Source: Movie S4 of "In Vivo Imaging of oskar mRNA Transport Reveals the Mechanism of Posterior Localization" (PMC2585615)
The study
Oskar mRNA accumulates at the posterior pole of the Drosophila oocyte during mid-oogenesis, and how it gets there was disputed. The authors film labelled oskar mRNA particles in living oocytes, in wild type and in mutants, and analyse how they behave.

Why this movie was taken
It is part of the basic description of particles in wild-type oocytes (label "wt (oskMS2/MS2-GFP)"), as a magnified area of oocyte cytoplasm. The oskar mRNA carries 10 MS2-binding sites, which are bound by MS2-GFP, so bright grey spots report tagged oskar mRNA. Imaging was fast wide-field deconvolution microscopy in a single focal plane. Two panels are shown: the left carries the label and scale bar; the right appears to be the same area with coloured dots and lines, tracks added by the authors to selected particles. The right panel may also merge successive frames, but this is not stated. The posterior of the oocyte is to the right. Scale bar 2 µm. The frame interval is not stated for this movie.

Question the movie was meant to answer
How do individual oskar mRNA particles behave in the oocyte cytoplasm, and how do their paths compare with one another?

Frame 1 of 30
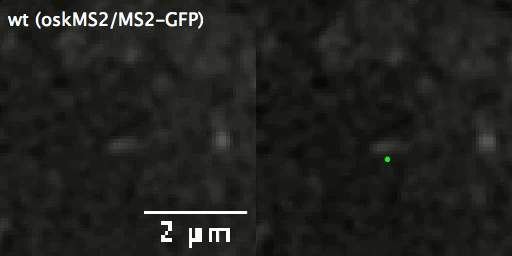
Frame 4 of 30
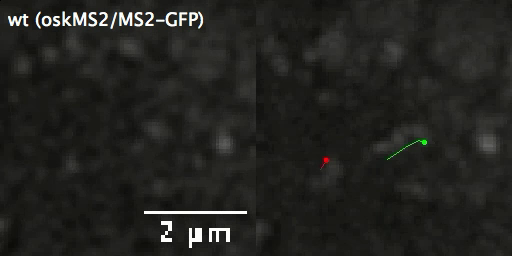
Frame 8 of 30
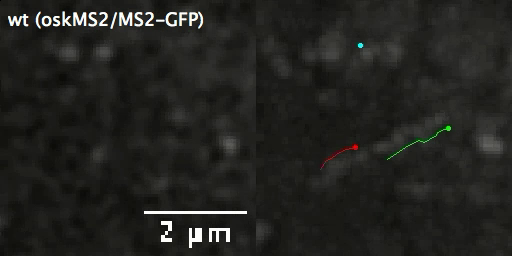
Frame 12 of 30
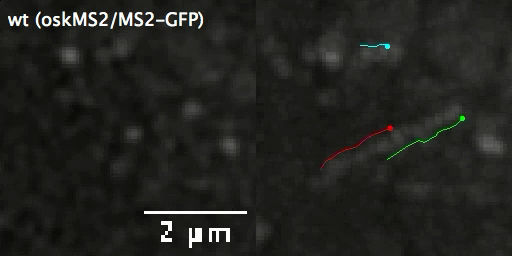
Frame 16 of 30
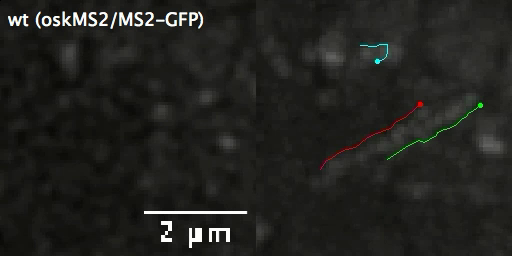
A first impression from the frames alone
Speed seems to depend on position along the route more than on the particle. Seen: the leader (frames 1-5) and the follower (about frames 11-15) make their long steps of 0.2-0.35 µm on roughly the same first micrometre. Each then drops to about 0.05-0.15 µm per frame on the same next stretch, some ten frames apart. The faint particle slows slightly farther on. The bright neighbour hardly moves, so this is not a frame-wide event. Known: kinesin-1 runs on microtubules and can be slowed by obstacles, associated proteins or opposing motors. Inference: the track or its surroundings may set the speed, for example through a filament end or overlap, a patch of MAPs, or denser cytoplasm. Motor number on each particle would not predict a shared place. Two clear cases are too few for proof.

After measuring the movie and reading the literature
Two RNA particles slow at the same distance
Two RNA particles following one another in a fly egg cell both slow at about the same distance along a shared route, but by then they are on two side-by-side paths, and a fainter third spot seems to run fast through the same stretch, so this movie cannot show that place rather than particle sets the speed.

Oskar RNA particles are carried along microtubules in the fly oocyte. The first reader saw a leading and a following particle slow at one point of a shared route and proposed that place, rather than particle, sets speed. The tests that would decide this, many particles per route and labelled microtubules, cannot be run here.

What is seen: 2 of 3 moving spots in this one movie slow near the same distance. The leader covers 0.22-0.35 µm per frame in frames 1-5 and 0.06-0.13 just after; the follower 0.15-0.32 up to frame 15 and then 0.05-0.14. Fitted breaks lie at 1.08 and 0.95 µm. They are stable in most windows, although the leader's moves to 1.40 over its whole track, because it keeps slowing. A nearly still neighbour excludes a frame-wide jump. The two speed profiles agree well (r=0.92; only 1 of 17 shifted versions does as well), which counts for the reader.

Two things count against. Up to frame 14 the paths agree within 0.11 µm; from frame 15 they lie 0.22-0.29 µm apart. The authors' merged panel shows this fork. A feature on one filament therefore cannot slow both, though shared surroundings could. And the faint third spot moves 0.29 and 0.34 µm in successive frames on the leader's lane, where the leader averaged 0.12 and 0.08. It is dim, yet a search in twelve directions found no second such pattern. If it is one particle, no permanent slow patch lies there.

Other movies do not settle it: 0 of 3 opened clearly repeat the effect. In the unannotated part of S3 one particle stalls, a second arrives, and one spot continues without slowing while a dim one lingers. The simpler linking is one stall and one pass; a swap would mean two slowdowns. S2 has too little overlap, and S1 was not measured.

I hold independent speed changes as most likely (40%). By break position alone, 15% of random pairs would match as closely, but the profile match makes chance less comfortable. A fork effect (20%) is weakened because the follower changes lane in its longest step. Leaving the focal plane or detaching (20%) and shared surroundings (15%) remain open.

The paper reports particles following similar paths and plots average speeds; none of Figs 1-5 plots speed along a shared path. Shared places where some vesicles pause and others pass are known in worm axons. What is left as new is two particles in another cell: real slowdowns, unproven rule.

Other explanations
(a) Fork effect: particles slow after taking either branch (filament change, end or overlap). About 20%. FOR: lanes separate between s=0.7 and 1.0 µm and both slow at 0.95-1.08. AGAINST: the follower changes lane during its longest step (0.32 µm, frames 14-15) and slows only afterwards. The faint spot joins from below and may not have crossed the fork, so it does not test this. No microtubule label.
(b) Shared surroundings or track set speed (dense cytoplasm, MAP patch). About 15%. FOR: matched profiles; a region wider than 0.3 µm could span both lanes. AGAINST: the faint spot's run; two lanes exclude one feature on a single filament. Survives if the faint run is a false link or the obstacle is temporary or probabilistic.
(c) Tilt out of the plane, or detachment into slow flow. About 20%. FOR: single plane; the leader's late steps of about 0.05 µm approach the neighbour's 0.04, and leader amplitude dips to 25 at frame 9, with widths near 9 px at frames 8-9 and the fit's limit being 9. AGAINST: amplitude recovers to 45 at frame 10, the follower stays at 44-56, and motion remains directed.
(d) Tracking or display artefact. About 5%. AGAINST: bends visible in kymographs, although the path was drawn by hand.

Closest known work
Nearest, PMC7873188 (opened, passages): in C. elegans axons vesicles both pause at and traverse the same place, taken as microtubule ends. Same: place-linked hold-up that some cargos pass. Differs: full pauses, at least 10 passing and 5 pausing per site, neurons. Left as new: only the setting (oskar particles, oocyte) and slowing rather than pausing, from two particles.
PMC10645962 (opened, passages): cargos jam at cytoskeletal intersections and share routes. Differs: many trajectories, unlabelled cargos in other cells.
PMC3985186 (opened, passages): dynein-driven mRNA particles in vitro reverse at MAPs and pause or detach at microtubule ends. Differs: dynein, in vitro.
PMC10948360 (opened, passages): Tm1 lowers Khc velocity from 0.240 to 0.099 µm/s in vitro. Same: regulation on the particle can change speed. Differs: nothing on place.
PMC3823658 (opened for keywords, no match).
PMC2749942, PMC5482975 (search abstracts only).

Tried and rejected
Frame-wide jump, drift or repeated frames. Focus loss as the whole cause: no lasting amplitude drop, but a dip at frame 9. Lane shift over time as the cause of the fork: the later faint spot lies on the leader's lane. Automatic white-dot tracking in S3 locked on a static knot and was redone. The first S3 kymograph was clipped and contained the authors' overlay; repeated on the unannotated copy, matched at correlations 0.78-0.83. S2 has too little overlap.

